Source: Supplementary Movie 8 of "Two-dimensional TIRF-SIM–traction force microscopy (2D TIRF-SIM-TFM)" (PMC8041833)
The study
The authors combine traction force microscopy with fast super-resolution TIRF-SIM. Cells sit on an elastic silicone gel coated with fluorescent beads; bead shifts give gel displacement, from which stress is calculated.

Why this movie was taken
It applies the method to a migrating primary Atlantic salmon keratocyte (skin epithelial cell) on a 10 kPa gel with 40 nm red beads. The frames are computed maps; the cell itself is not shown. Left column, TIRF-SIM; right, widefield (WF) made by averaging the same raw frames. Top, lateral displacement relative to the relaxed gel (0–800 nm); bottom, lateral stress (0–1500 Pa). Colour, dark blue to yellow, is magnitude; black arrows are the vector map. The top-right panel is labelled "displacement change", but the description calls both top panels displacement. Analysis window 32 px (960 nm). 2.5 frames per second, printed clock 0 to 24.0 s; a 5 s pause after 30 frames does not seem to be counted in the clock. Scale bar 10 µm.

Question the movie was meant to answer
Where, in which direction and how strongly is the gel displaced and stressed during migration, how does this change over time, and how do the two imaging modes compare?

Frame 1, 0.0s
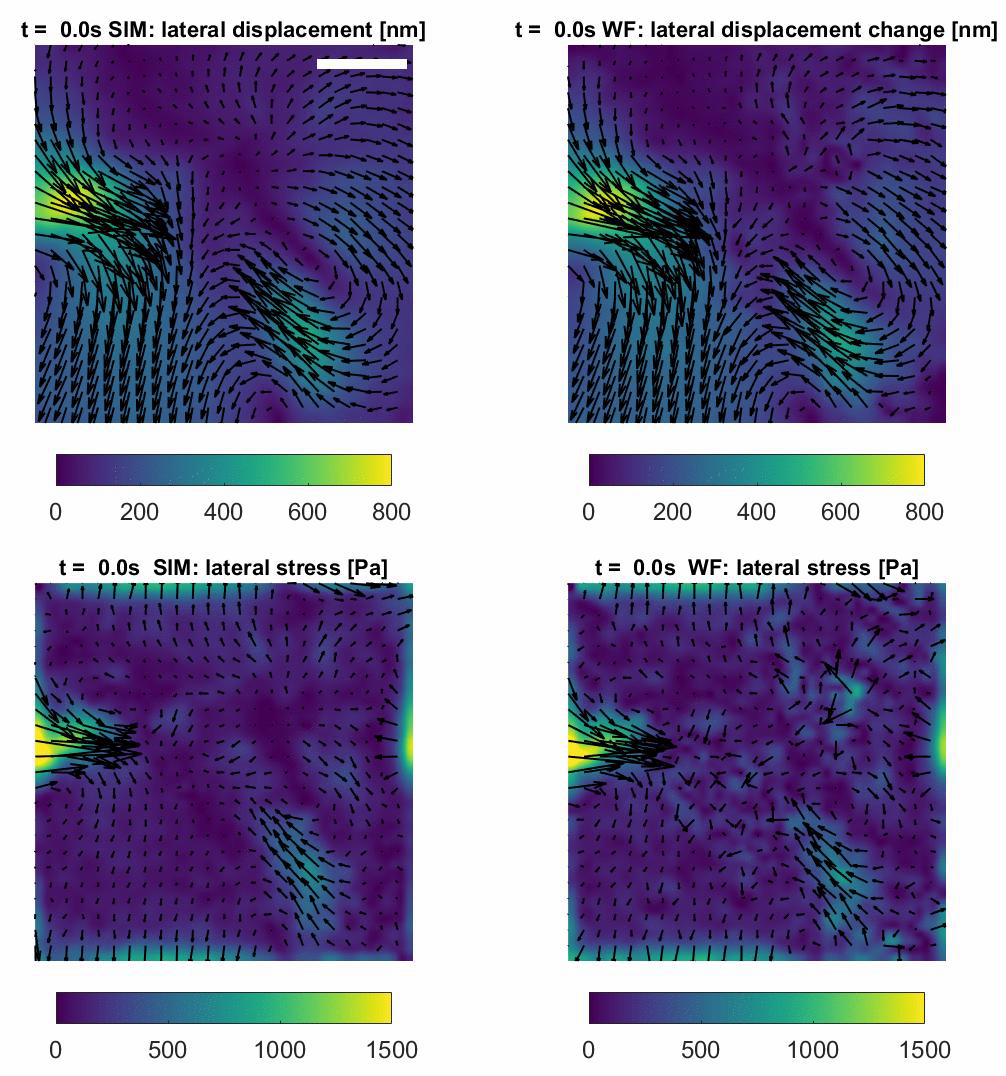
A salmon keratocyte crawls by extending a broad actin-rich lamellipodium while myosin II contracts the actin network, mainly toward the rear and sides. Integrin adhesions pass this tension to the gel. In other fish keratocytes the strongest tractions sit at the two lateral rear edges, while those at the front are weak [PMC6396918], and stress fibres linking the two sides pull almost perpendicular to the direction of travel [PMC6050267]. The cell is not shown here, so the experiment reads its grip only through how the gel deforms, and asks whether these forces shift within seconds.

At the start the gel is already under load, pinched between two unequal, roughly opposed pulling sites. One, cut off by the left border, drags the gel inward by 700 to 800 nm with stress near or above 1500 Pa; the other, about 25 µm away at lower right, pulls back toward it by roughly 450 nm at some 600 Pa, about 45° upward. In the companion recording of the same cell (Supplementary Movie 7) these sites lie under the two ends of a crescent whose convex edge faces up and to the right, so they are the flanks. The gel at lower left, behind the cell, is displaced by about 250 nm with little stress, so it is probably being carried passively by the elastic sheet. Both modes recover the two sites. The extra stress specks in widefield are probably tracking noise, and the bright band on the right border, level with the stronger grip but away from the cell, is probably a calculation edge effect, not adhesion.

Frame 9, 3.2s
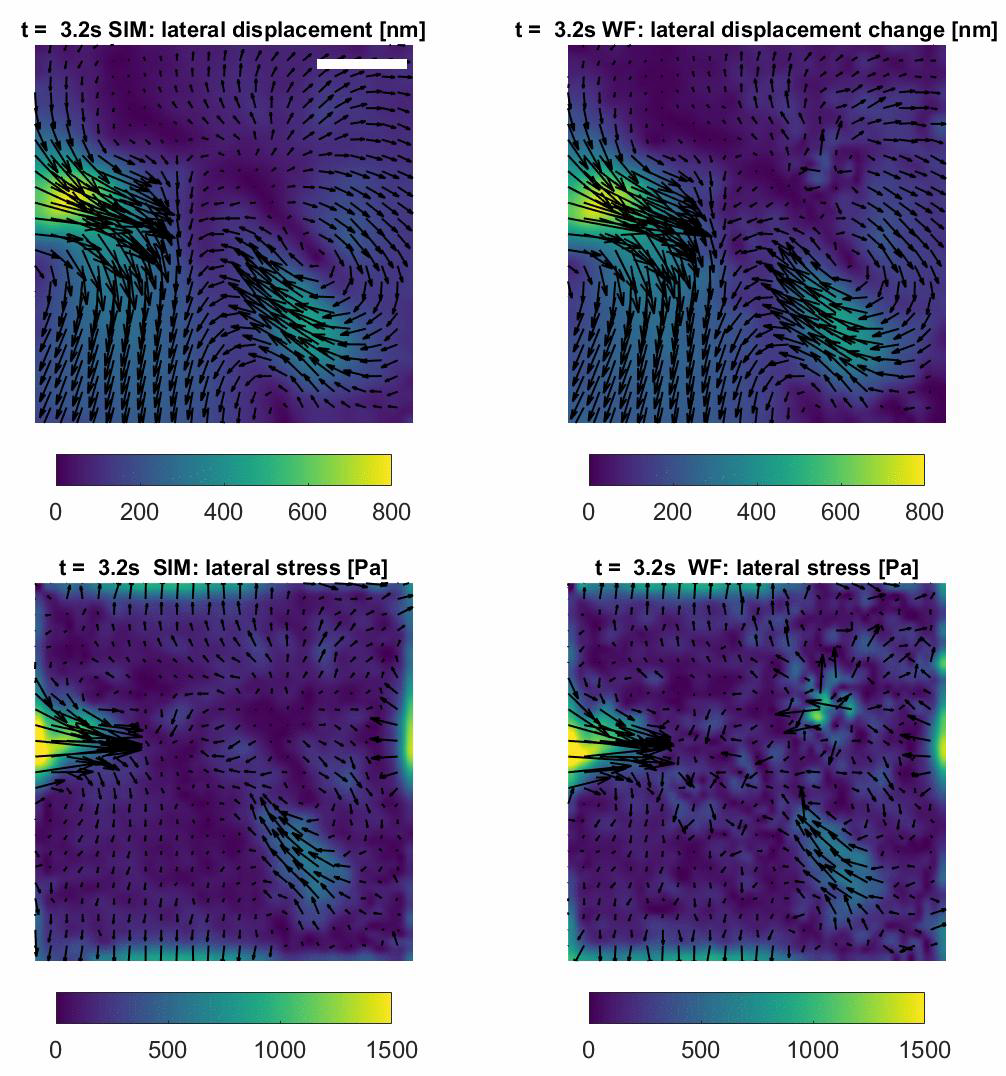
The keratocyte holds its overall grip almost constant over these 3 s, while the weaker pulling site at lower right begins to redistribute its load. Tension there eases at the far lower end, and the loaded patch becomes shorter and broader, its centre lying perhaps 1 µm higher, with peak stress still around 600 Pa. Both modes show this gradual change, so it is probably real, although it is only about one analysis window in size. Adhesions at the lower end may be slipping or letting go as the cell advances, passing load to neighbours that still hold; a shift in actomyosin pull without detachment would look similar.

The stronger site at the left border keeps its inward pull, so sustained contraction continues there. At upper right, widefield stress specks jump position and reverse direction within 0.4 to 0.8 s with no SIM counterpart, which strengthens the reading that they are tracking noise, not brief adhesions.

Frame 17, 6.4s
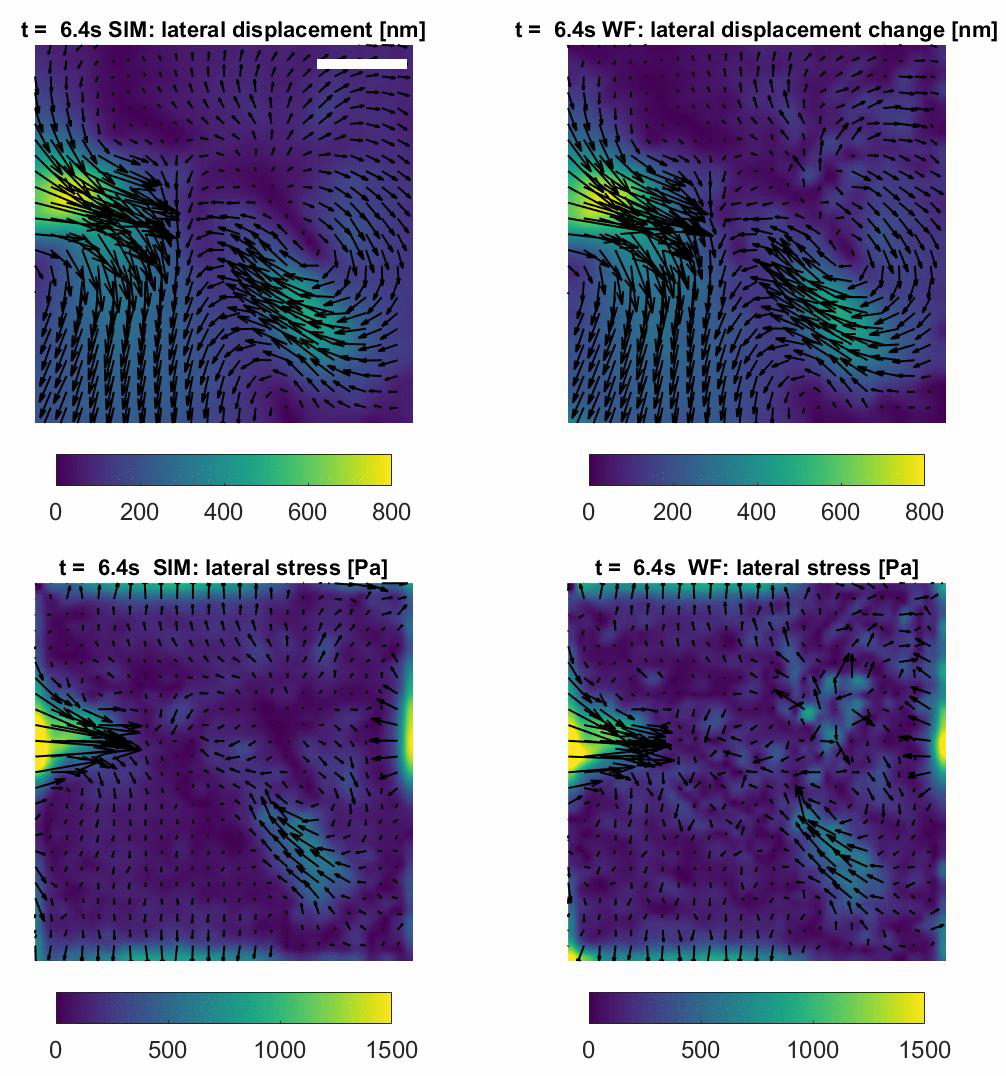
The keratocyte keeps contracting against its two grips, and the slow redistribution continues at both of them. At the weaker one the loaded patch moves up by a further 0.7 µm or so, its lower end fading while its inner, upper end holds stress with a peak near 600 Pa, and the gel there is drawn in slightly more. Because the change is gradual, with no sudden recoil, adhesions are probably slipping or handing load to neighbours, not detaching together. The step is still below one analysis window, but both modes show it, and the rate of about 0.2 µm/s is plausible for crawling. In the companion recording of this cell (Supplementary Movie 7) the cell advances up the field over the same seconds at about 0.15 µm/s.

The stronger grip is not static: it creeps the same way by perhaps 0.3 µm, and its zone of highest stress grows by roughly 15 to 30%, so the pull there is probably strengthening, although the border makes its absolute stress uncertain. Widefield specks at upper right keep rearranging without a SIM counterpart. They lie mostly a few micrometres ahead of the cell's leading edge in the companion recording, where no adhesion could pull, as expected of noise.

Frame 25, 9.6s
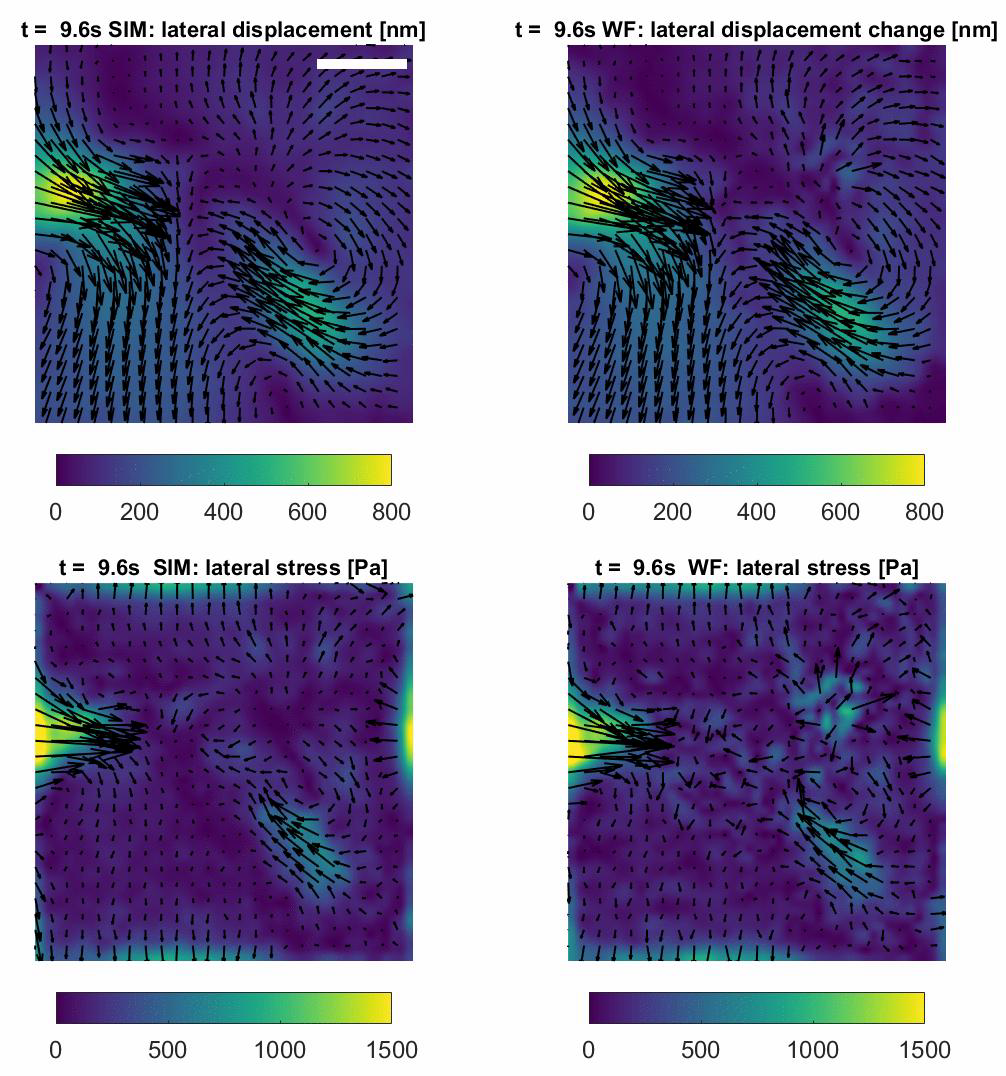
The keratocyte still holds the gel between its two grips, and the weaker grip keeps moving while its load rises a little. In SIM the lower end of its loaded patch fades slightly further, peak stress edges up from about 600 to 650 Pa, and the gel is drawn inward by about 450 to 500 nm. A general fall in myosin pull should dim the whole patch, so this favours a local handover: outer adhesions probably slip or release, and those further in carry their load. The patch hardly changes in length as its centre moves up by about half a micrometre, so the loaded zone is mostly being carried along with the flank, not shrinking. In the companion recording the trailing tip of this flank also retracts. The step is under one analysis window, so its support comes mainly from continuing the earlier trend.

The stronger site keeps its pull, with no sudden recoil in the gel around it, so its adhesions are probably resisting sustained contraction. Widefield specks at upper right weaken and return without any SIM counterpart, again like noise.

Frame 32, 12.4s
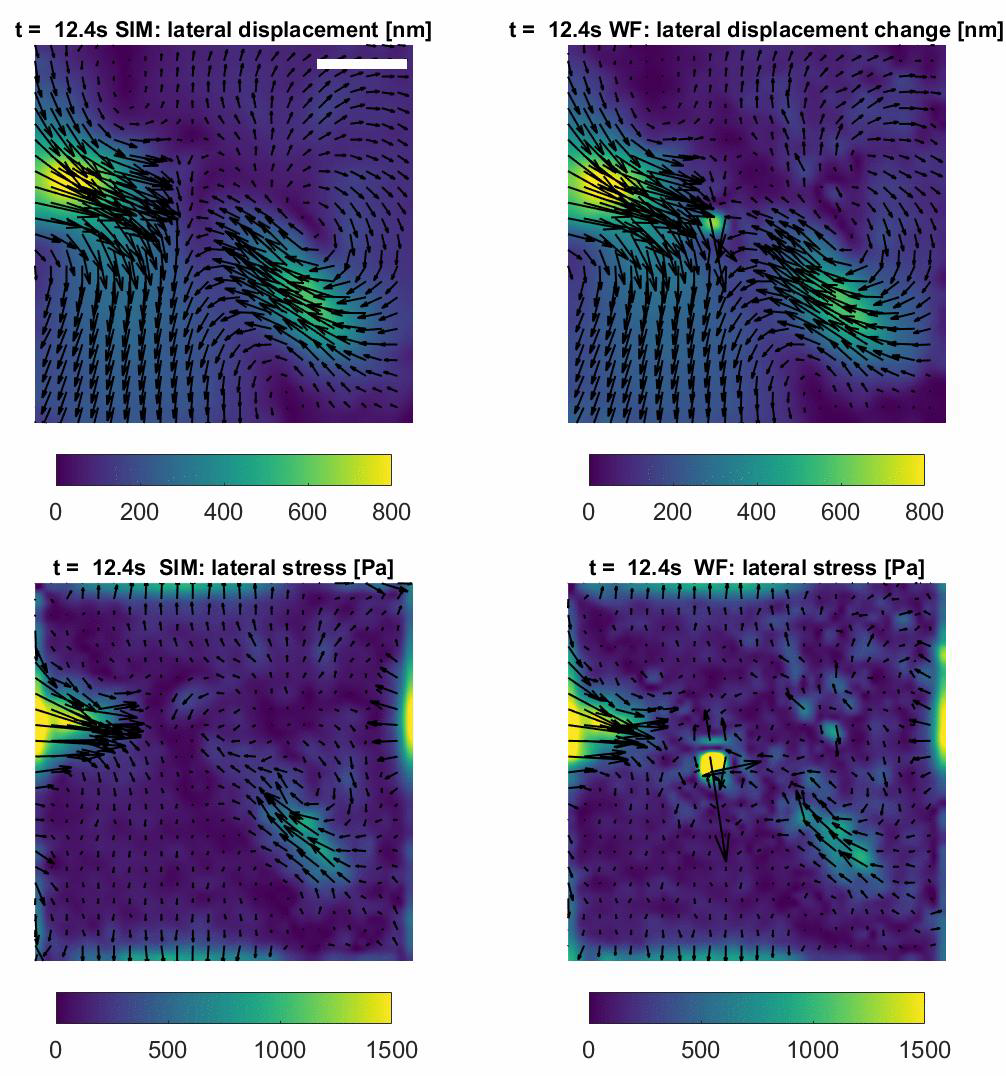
The keratocyte carries its whole grip forward: both pulling sites have shifted the same way, toward the top of the field, by about 1 µm. Most of the clear step appears between 11.6 and 12.0 s, where the uncounted 5 s pause should fall, so it need not be a sudden jump. In the companion recording the cell itself steps forward by about 0.7 µm between those two frames; over 5.4 s that is 0.13 µm/s, close to its pace before the pause and within the 0.11 to 0.16 µm/s measured for keratocytes of another fish [PMC3086868]. Taken as a single 0.4 s interval, it would require an implausible 1.7 µm/s.

Both grips also pull harder after the pause. At the weaker one the gel displacement peak rises from about 500 to 550 nm or more, its strongly displaced area grows by about half, and peak stress climbs from about 650 to above 750 Pa; the stronger one changes less. Myosin tension has probably risen, or load has concentrated on forward adhesions. Stage drift would add a uniform displacement to the gel, not move both stress patches.

The intense widefield spot between the sites at 12.4 s lasts one frame and is absent from SIM, so it is probably a bead-tracking failure.

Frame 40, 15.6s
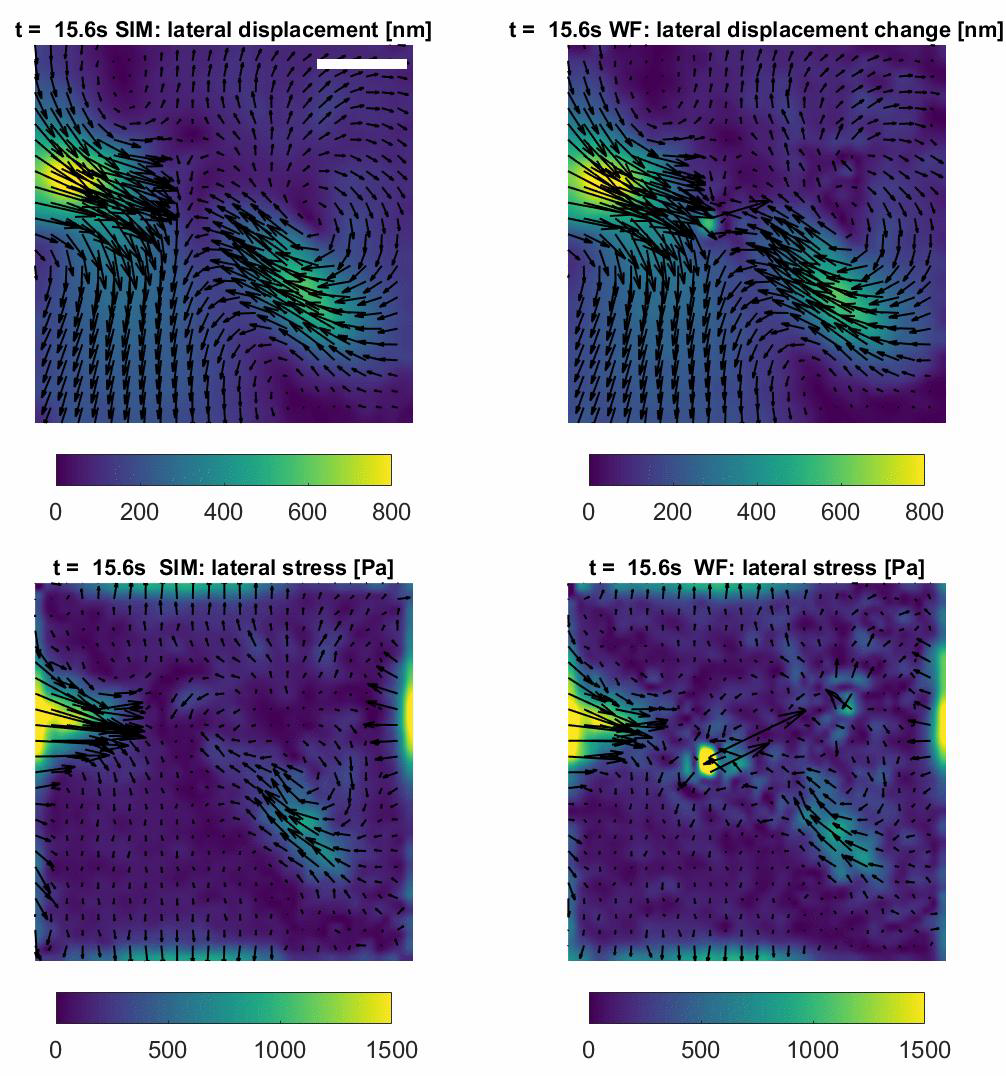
The keratocyte holds its stronger inward pinch while the weaker grip keeps travelling. In SIM the stronger site maintains its pull of nearly 800 nm, and the weaker one still draws the gel inward by about 550 nm, with stress peaking near 700 to 750 Pa, so myosin tension and adhesion resistance probably stay in balance. The weaker patch moves up by about 1 µm over these 3 s, with its outer end fading, in both modes. In the companion recording the cell advances at about 0.1 µm/s over the same interval, and the trailing end of this flank thins into strands pointing back along the pull, like retraction fibres. The loaded zone therefore moves faster than the cell as a whole, probably because outer adhesions let go while more forward ones take the load.

Intense widefield spots between the sites recur, vanishing and reversing direction within 0.4 to 0.8 s. SIM shows none of them, and forces above 1500 Pa should deform the surrounding gel, so they are probably tracking failures. They lie under the cell body, 6 to 7 µm inside its edge. Gel squeezed between the opposing pulls may crowd beads beyond what widefield can resolve, though this is a guess.

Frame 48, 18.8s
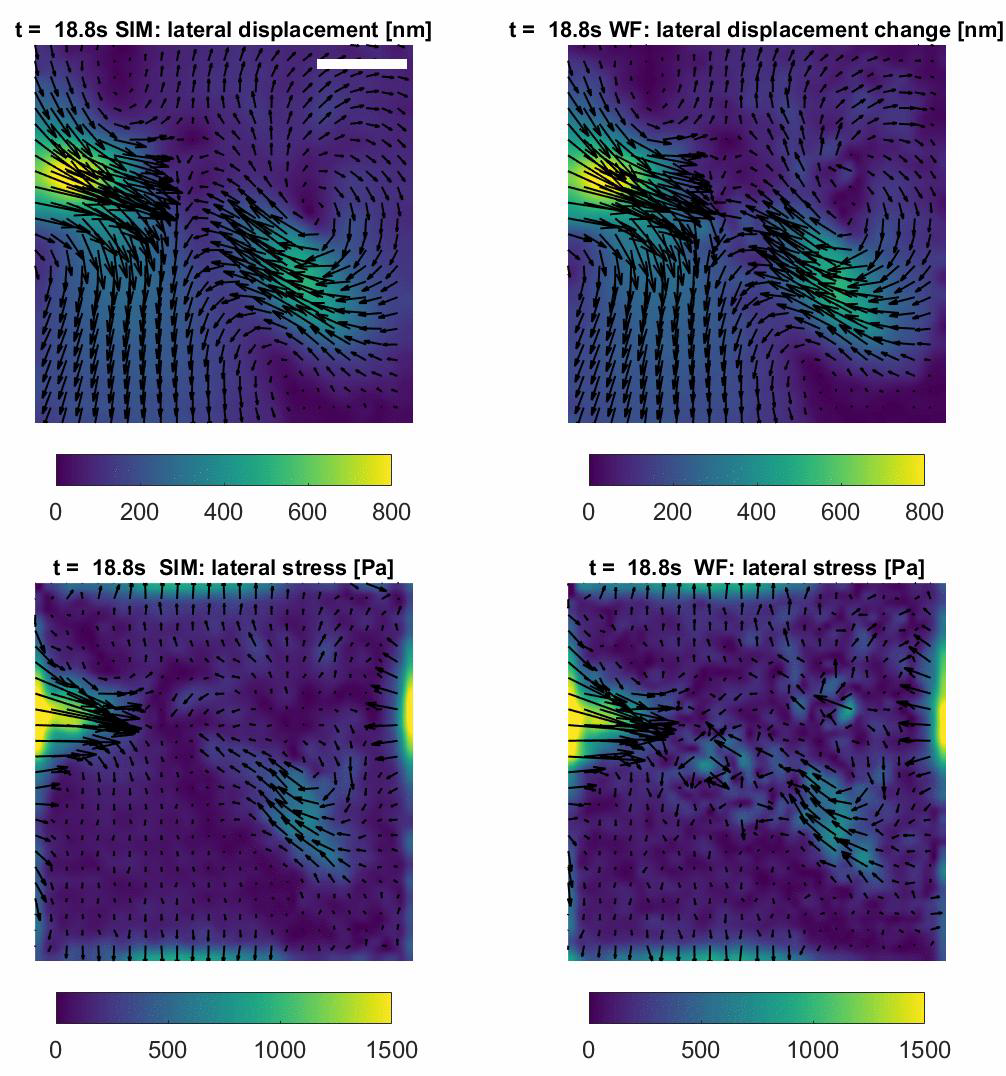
The keratocyte keeps the gel pinched while its weaker grip creeps forward again and begins to relax slightly. In SIM that site's stress patch and displacement peak both move up the field by about 1 µm. Stress fades at the outer, lower end and stays highest, above 600 Pa, toward the upper, inner end. The step is about one analysis window, but it continues the earlier direction, with trailing adhesions probably slipping or letting go while those ahead hold. The gel there remains drawn inward by about 500 nm, down from about 550 nm, and its peak stress falls from above 700 to about 630 Pa in SIM, with a similar decline in widefield. There is no sudden recoil, so this looks like gradual loss of load through slipping adhesions or slightly weaker myosin pull, not a collapse of contraction.

At the stronger site, displacement and stress change by less than about 10%, too little to separate from scatter between frames, so it is probably still fully loaded.

Widefield again shows intense spots between the sites that swing direction and fade by 18.8 s. SIM shows none, so tracking failure remains the likelier reading.

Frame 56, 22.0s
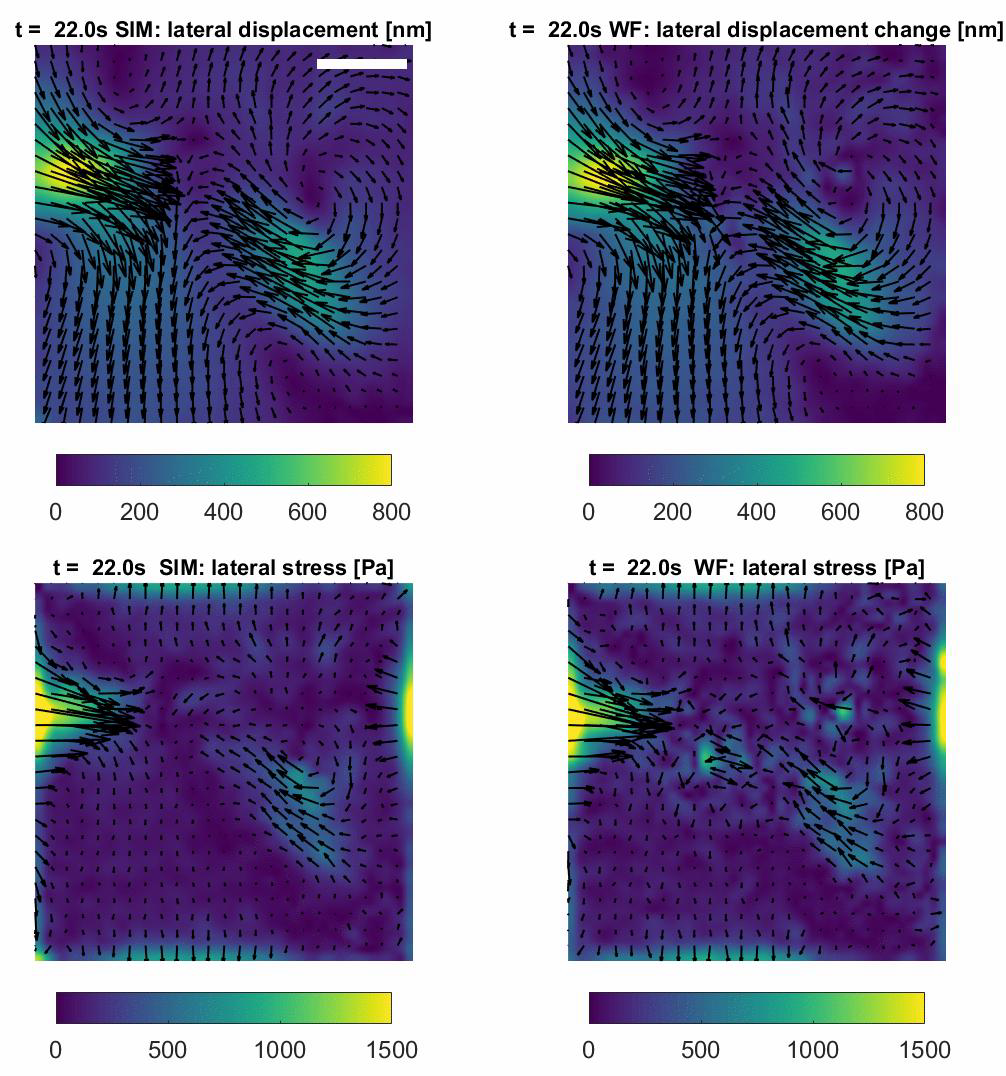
The keratocyte keeps its two-sided pinch, but both grips now seem to carry slightly less load. In SIM the weaker site's displacement peak moves up by roughly 1 µm and its stress patch by about 0.8 µm. The patch keeps its length, its lower end fading as its upper end advances, so the loaded zone travels with the retracting flank. This fits trailing adhesions slipping while those further forward keep the load. The gel there is drawn in by about 460 nm, compared with 500 nm at 18.8 s, without sudden recoil.

At the stronger site the zone of greatest displacement stays the same size within scatter. Its highest-stress zone, however, contracts by roughly 10 to 25% in both modes, which suggests mild easing there too. Slow adhesion slippage, weaker myosin pull or a grip changing shape at the cut-off border would all fit, and the border makes that stress less reliable than the displacement.

Widefield stress spots between the sites flare to about 1500 Pa and collapse within 0.4 s with no SIM counterpart, still pointing to tracking failure.

